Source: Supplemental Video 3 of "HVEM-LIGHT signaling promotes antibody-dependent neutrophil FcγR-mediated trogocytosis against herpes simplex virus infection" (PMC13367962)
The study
The authors ask which immune cells kill herpes simplex virus (HSV)-infected cells coated with antibody, and by what mechanism. They co-culture mouse neutrophils of different genotypes with infected target cells and film them.

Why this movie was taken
It is one of three movies differing in neutrophil genotype (wild type, Hvem knockout, FcγRIV knockout); here the neutrophils are from mice lacking the Fc receptor FcγRIV. Targets are HSV-2-infected Vero cells, detached and coated with immune serum from mice given the ΔgD-2 vaccine. In the matching figure, green is DiI, a lipid dye put on target membranes, and red is calcein-AM, loaded into target cytoplasm and lost when a cell dies. Neutrophils were not given a dye; the grey channel is not explained. Target:neutrophil ratio 1:5 (Methods). 20× objective, one frame every 30 s, starting 15 min after mixing, for co-culture of up to 2.5 h; playback 10 frames/s. No clock or scale bar is visible in the supplied frames.

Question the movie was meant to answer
When neutrophils lack FcγRIV, does target membrane dye appear in them, and do the targets keep or lose calcein?

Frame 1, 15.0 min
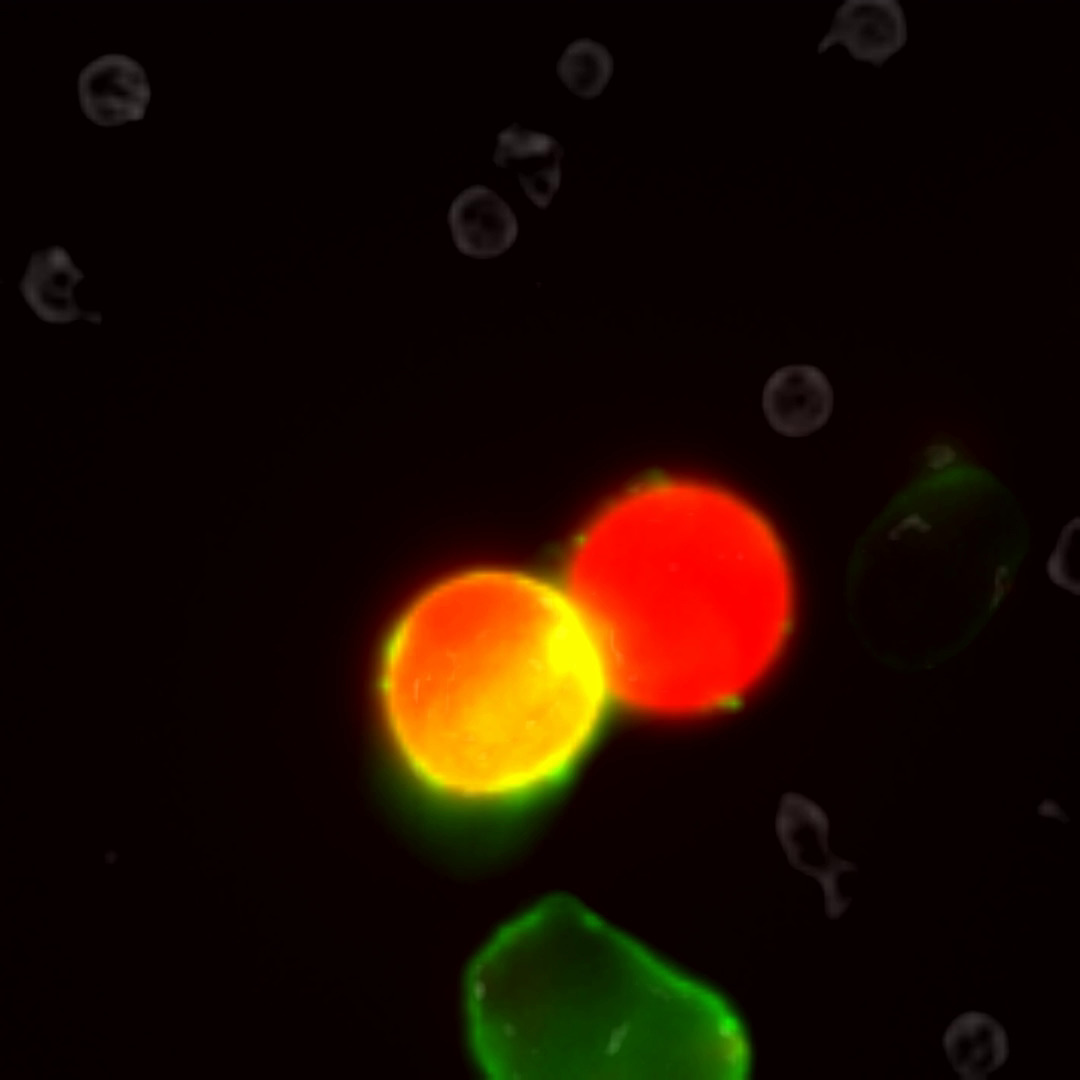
Infected Vero cells display HSV-2 glycoproteins on their plasma membrane, and the ΔgD-2 immune serum has presumably coated these with IgG. Neutrophils read such IgG through Fcγ receptors. In other antibody-coated targets, this engagement lets neutrophils bite off pieces of membrane (trogocytosis), and enough bites can rupture the cell. Mouse FcγRIV is an activating receptor for IgG2a/c and IgG2b; these neutrophils lack it but may still use FcγRIII. The experiment asks whether they can still take DiI-labelled membrane and make targets lose calcein.

At 15 min, two rounded, touching targets are alive with intact membranes, since both are filled with calcein. One also carries strong DiI; in the other, DiI shows mainly as small spots at the rim, which could be target blebs, debris or early contact sites. Two other targets keep DiI but have little or no calcein, so they are probably already dead or leaky. Detachment, infection or earlier attack could explain that, so they say little about killing here.

The small, dim, unlabelled cells are most likely neutrophils. Some are round, while others are elongated with trailing tails, a shape typical of crawling cells. Most lie apart from the two live targets, and none clearly contains DiI. The attack, if any, has yet to show itself.

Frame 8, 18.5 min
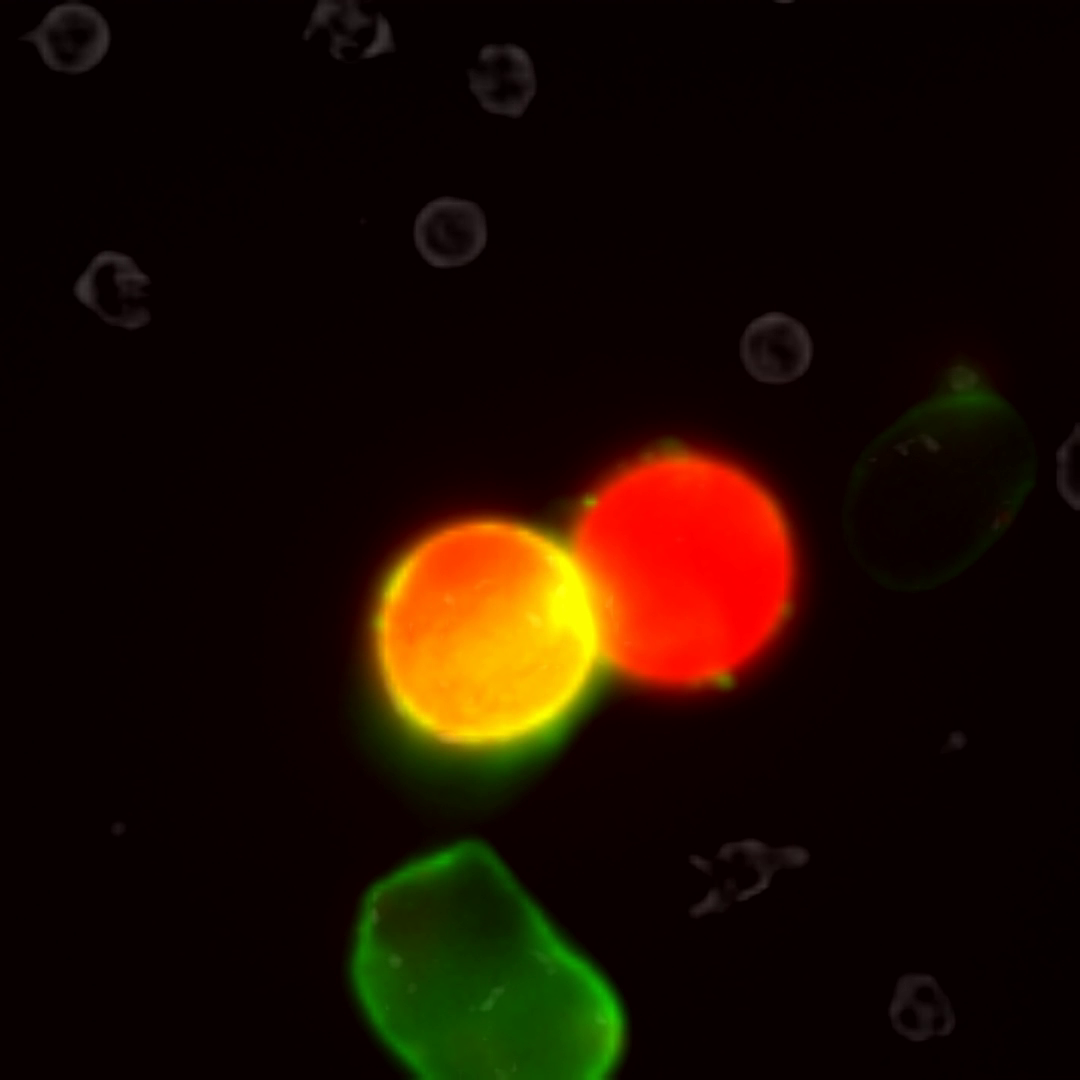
The neutrophils are motile but have not engaged the live targets, so the missing FcγRIV has not yet been tested here. The neutrophil nearest the live pair's lower side changes shape every 30 s or so, from tailed to stretched to compact to branched. This suggests rapid actin-driven protrusion and contraction, so losing the receptor has not paralysed its cytoskeleton. Another irregular neutrophil appears to crawl steadily away from the targets, covering roughly two to three of its own diameters. Rounder neutrophils shift modestly, and the targets drift too, so small displacements need not mean crawling.

Both live targets keep their calcein, and no neutrophil clearly gains DiI. The DiI spots on one target's rim stay in place with no neutrophil visible against them, which favours blebs or debris over contact sites. Without contact, survival may simply reflect too few encounters rather than failed killing.

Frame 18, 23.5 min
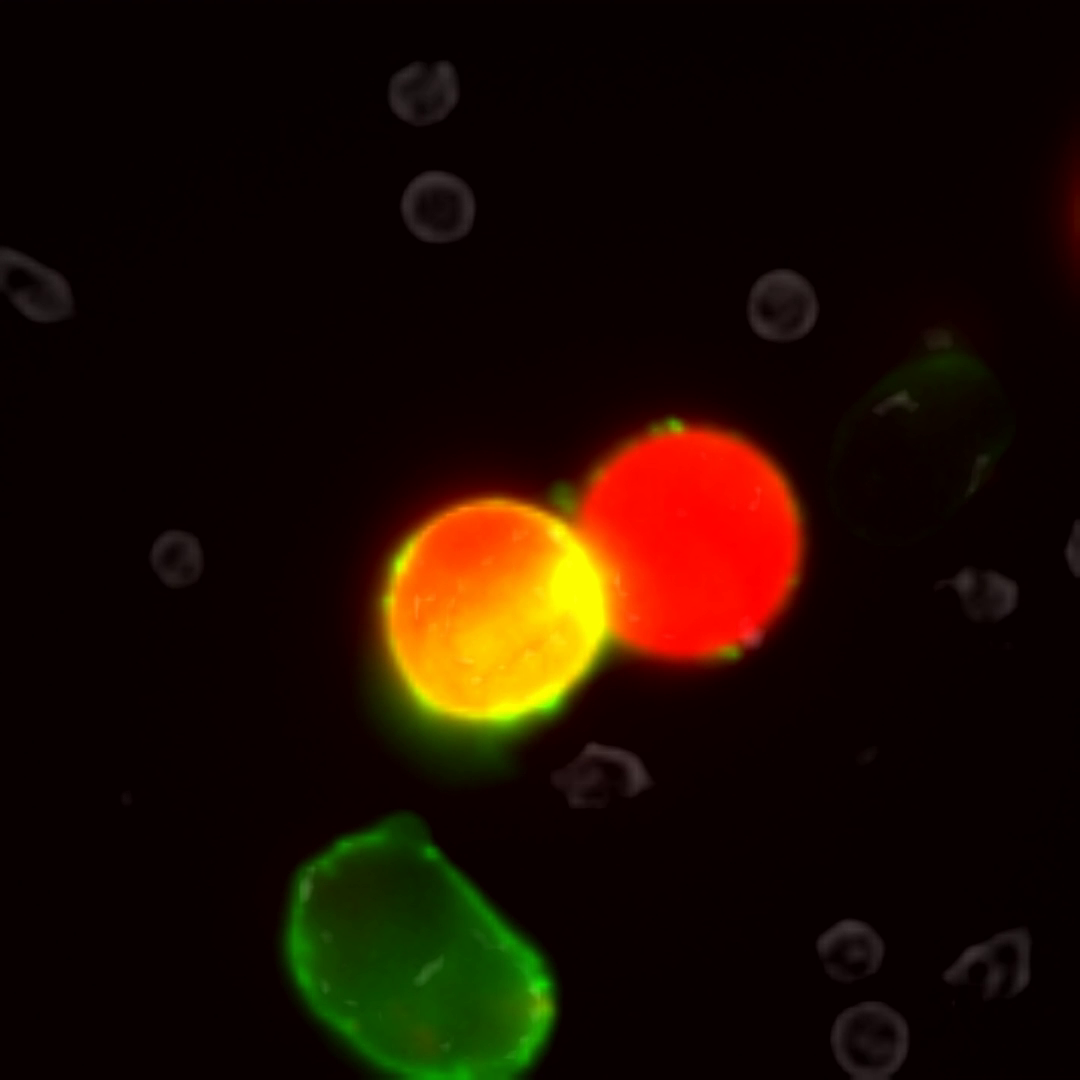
One FcγRIV-deficient neutrophil is now closing on the live pair. It crawls about two of its own diameters toward the target with more DiI, lingering and reshaping partway, then covers much of the remaining distance in the last minute or so. It still stops short of visible contact. FcγRIV senses IgG only on contact, so a cell without it should still be able to crawl here. One track cannot tell attraction to target-derived signals from a random walk, especially as another irregular neutrophil keeps moving away and others enter the field elsewhere.

Both live targets keep their calcein and round shape, and no neutrophil clearly carries DiI. A tiny pale body now lies against the less DiI-rich target, but it is much smaller than a neutrophil and is probably drifting debris. DiI spots along the targets' rims sharpen and fade with focus, so they do not show biting. The receptor's absence still awaits a real test.

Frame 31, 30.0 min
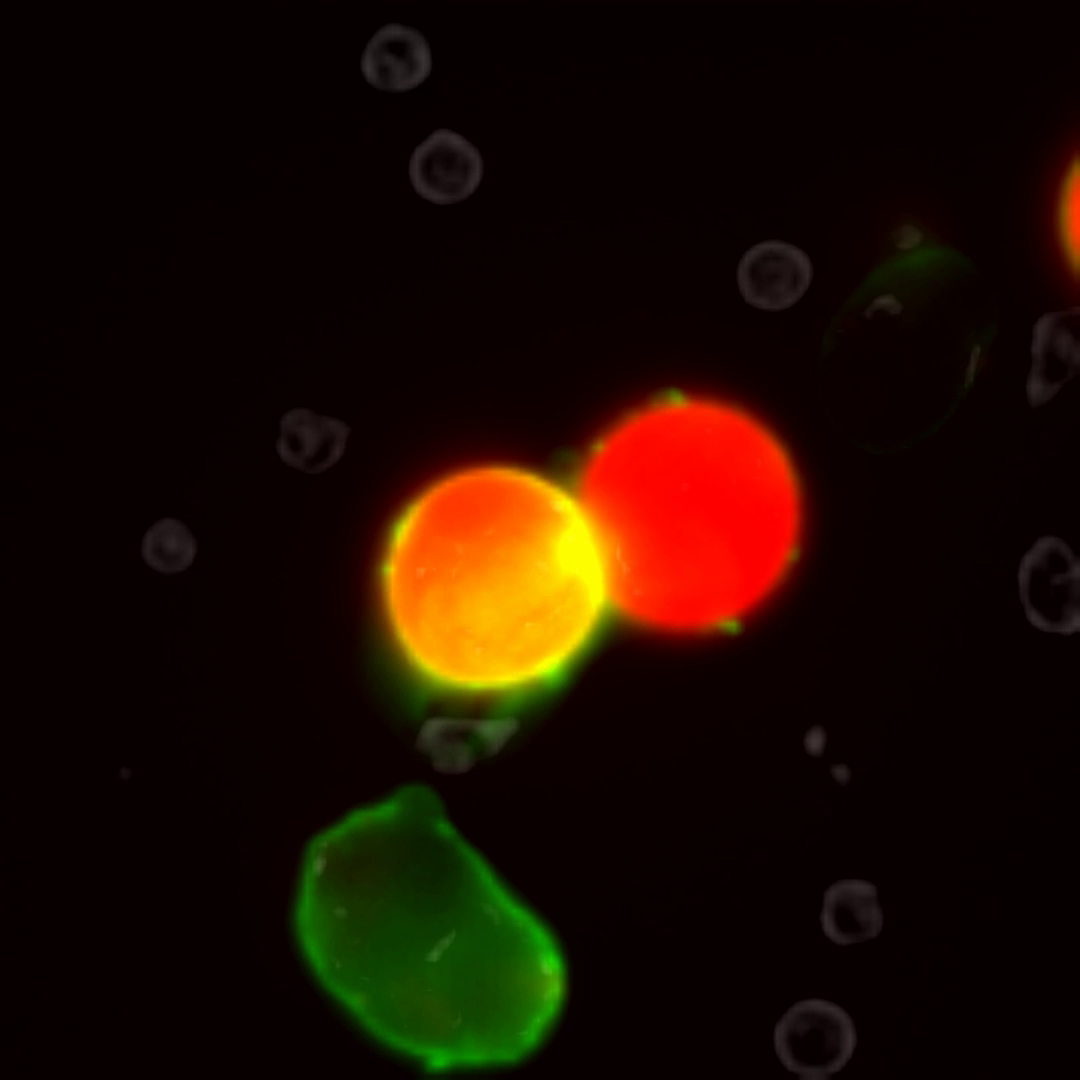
An FcγRIV-deficient neutrophil has reached the underside of the DiI-rich target, giving the first plausible test of contact. It stretches, turns toward the target and arrives between about 25.5 and 27 min, then stays for at least three minutes, switching between compact, spread and upright shapes. At 29 min it seems to reach the target's edge, but by 30 min it lies flatter and slightly apart. This looks like probing without firm, spreading attachment; weak IgG sensing could explain it, though other Fc receptors or adhesion molecules could still hold the cell there.

The neutrophil's faint DiI signal probably comes from the target's out-of-focus membrane glow, which was there before it arrived, so it is not evidence of trogocytosis. The target keeps its calcein and round shape, so any contact has not yet ruptured it. A second irregular neutrophil comes near the same target's other side by 25.5 min, then edges back without visible contact. The tiny pale body has left the other target, supporting loose debris.

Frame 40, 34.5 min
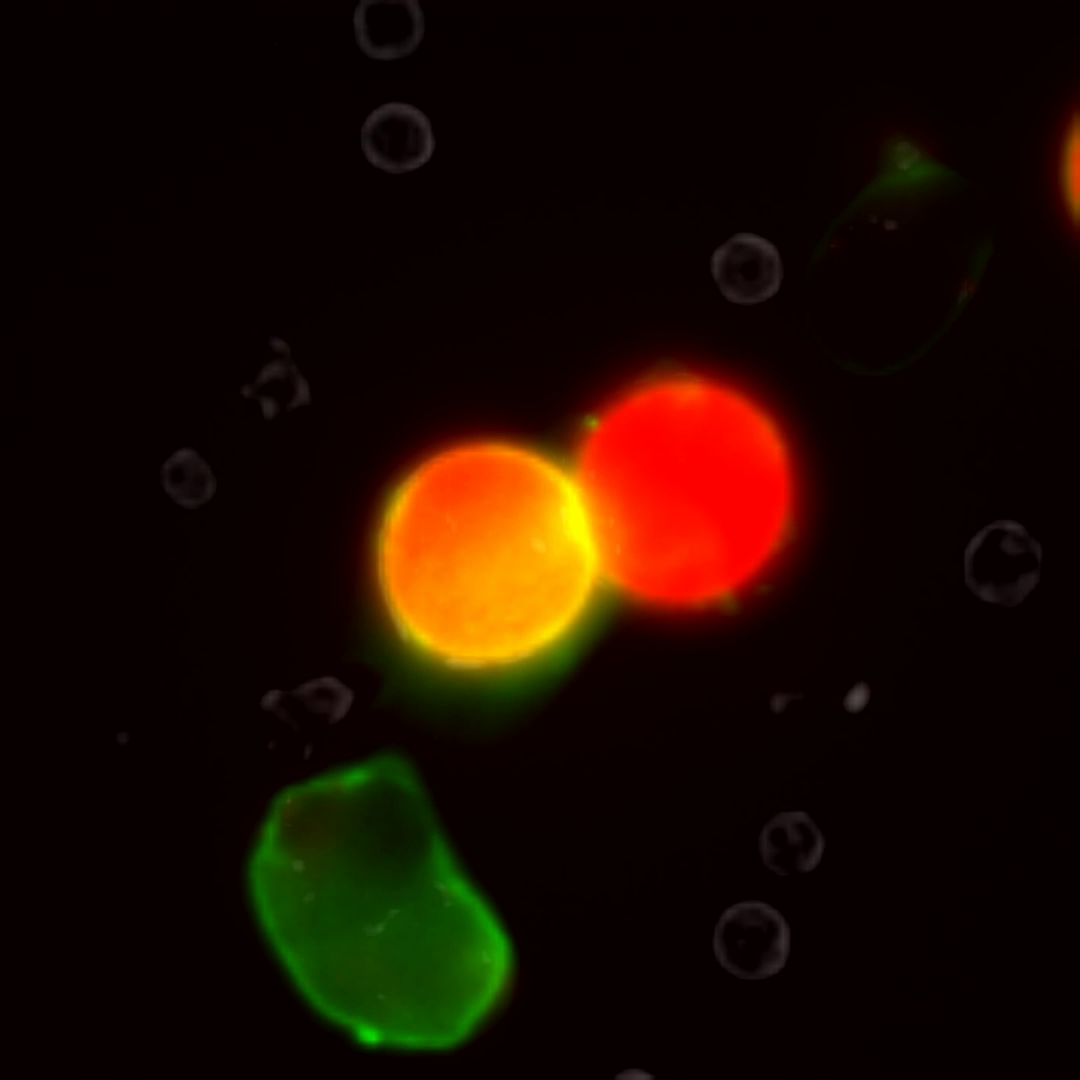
The FcγRIV-deficient neutrophil disengages from the DiI-rich target without killing it. It keeps reshaping under the target's edge until about 31.5 min, shifts along the underside by 32 min, then stretches away and ends roughly two of its own diameters from where it had been probing. A cell that can leave this readily was probably never held by strong receptor or integrin adhesion. That fits weak IgG sensing without FcγRIV, but a single brief visit could also end this way by chance, or without true membrane contact.

Once clear of the target's glow, the neutrophil shows no visible DiI, which supports the earlier reading that its faint signal was not acquired membrane. Bites too small to detect remain possible. The target keeps its calcein and round shape, so no rupture followed within minutes. Its rim DiI softens along with the neighbouring target's spots, indicating a focus shift rather than membrane removal. The branched neutrophil on the other side keeps reshaping but stays apart from the target.

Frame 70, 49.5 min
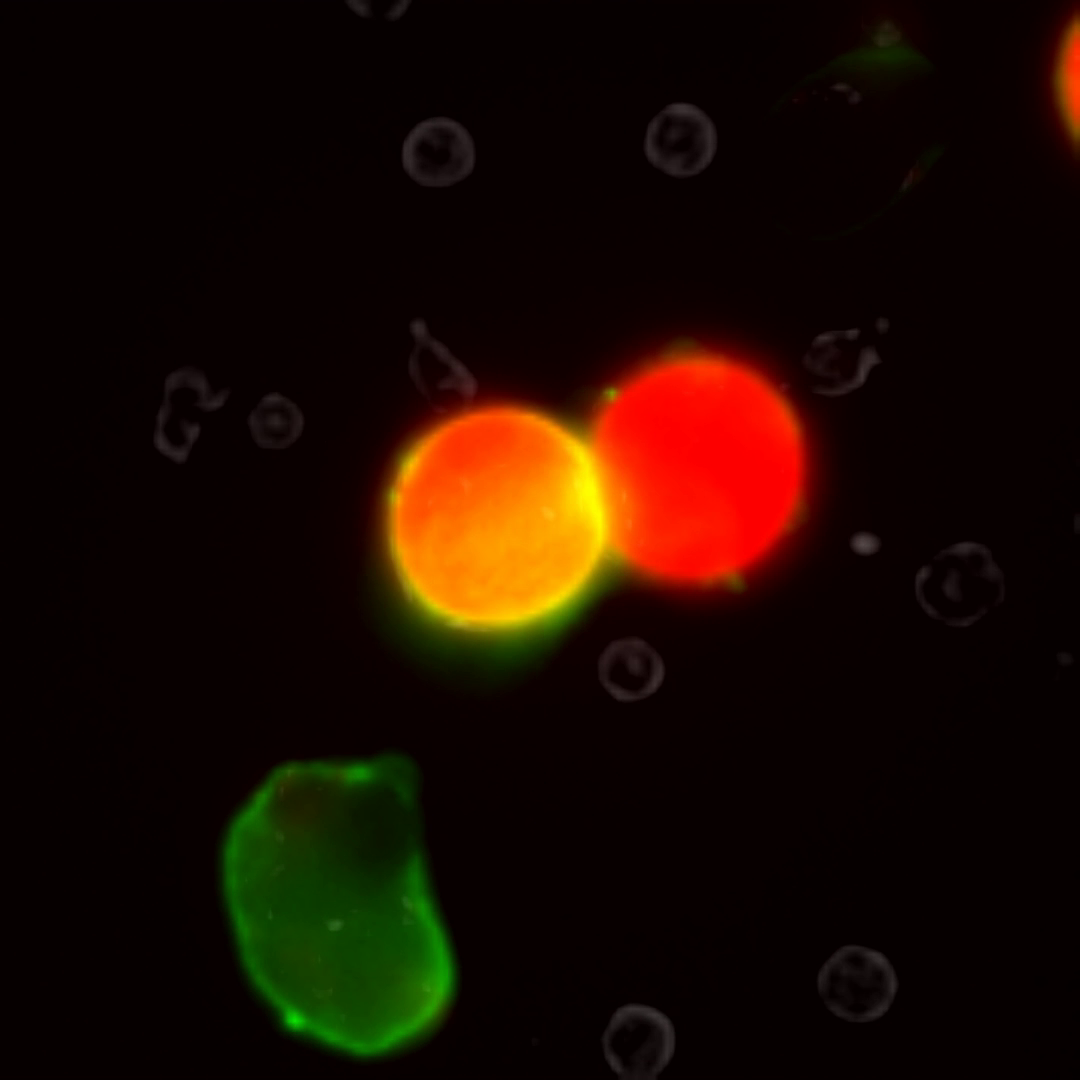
FcγRIV-deficient neutrophils now reach both live targets, yet neither target is visibly harmed. The neutrophil long seen reshaping beside the DiI-rich target closes in from about 44.5 min. By 49.5 min its broad end abuts the target's edge and its thin tail points away, the polarity of a cell crawling toward it. Another comes up against the DiI-poor target by 47 min, but stands slightly apart by 49.5 min. That repeats the earlier quick disengagement and modestly strengthens the idea of weak adhesion, though in projection neither cell need have truly touched. The earlier visitor probably crawls away, then arcs up past the DiI-rich target, so it remains motile.

Both targets keep calcein and shape, and the visiting neutrophils show no clear DiI, so neither rupture nor trogocytosis is detectable, although the newest contact is only minutes old. The unpolarised round cell nearing the pair's underside may simply be drifting. The pale body crossing the DiI-poor target is probably debris.

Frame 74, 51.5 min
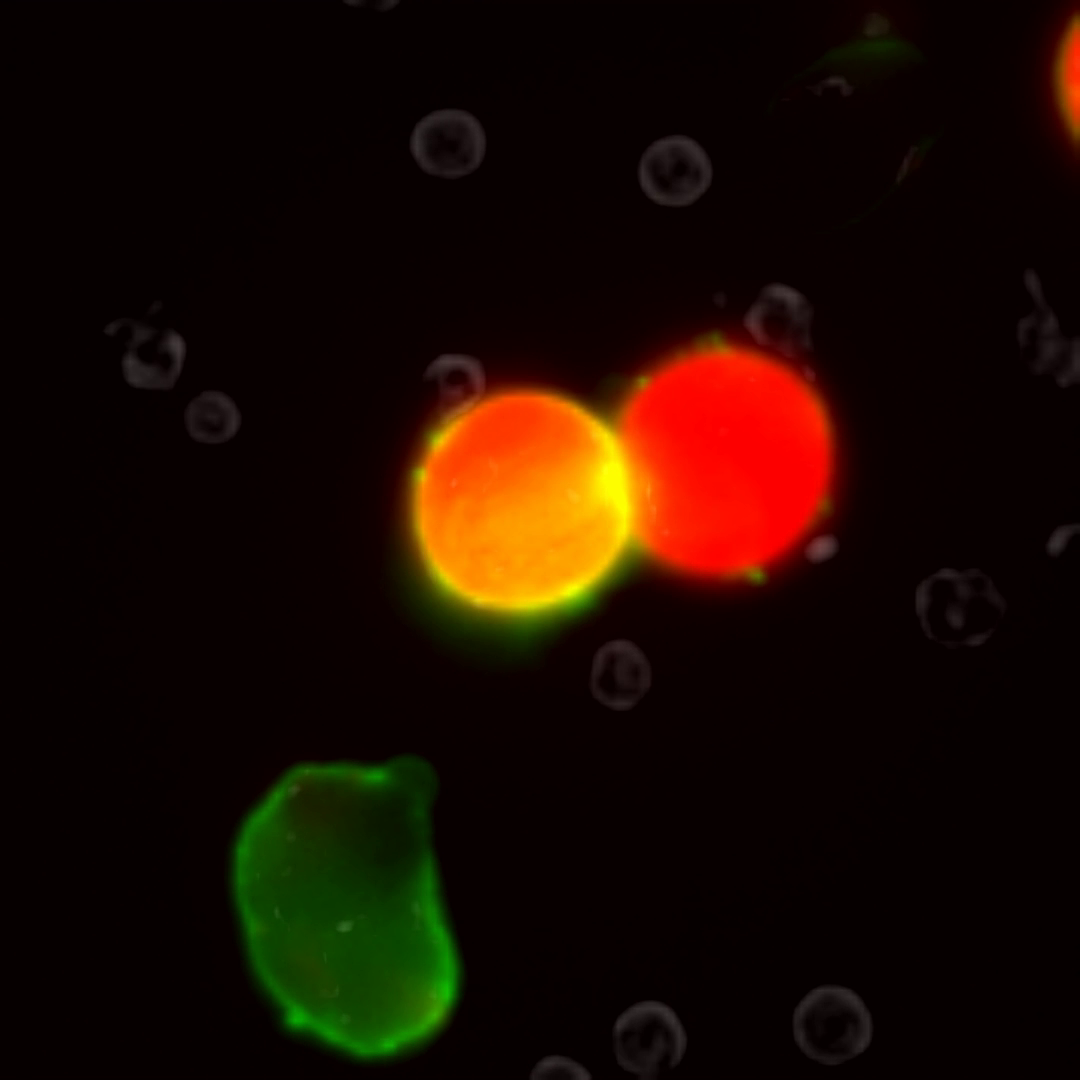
Both live targets now have an FcγRIV-deficient neutrophil working at their edge, and still neither is visibly damaged. The neutrophil on the DiI-rich target stays there as the target shifts. It draws in its tail, reaches toward the target with a narrow foot at 50.5 to 51 min, then rounds up against the rim by 51.5 min. Staying with a moving target suggests some adhesion, perhaps through integrins or FcγRIII, but rounding rather than flattening suggests the contact is not developing into a broad, firm synapse.

The neutrophil beside the DiI-poor target stretches, then crawls around the target's shoulder until it appears to touch it again. My earlier reading of its gap as disengagement was premature, so this cell no longer supports weak adhesion. The round cell beneath does not follow the pair, which favours drift.

Neither visitor shows clear DiI and both targets retain calcein, so contact has not produced detectable trogocytosis or lysis within these few minutes.

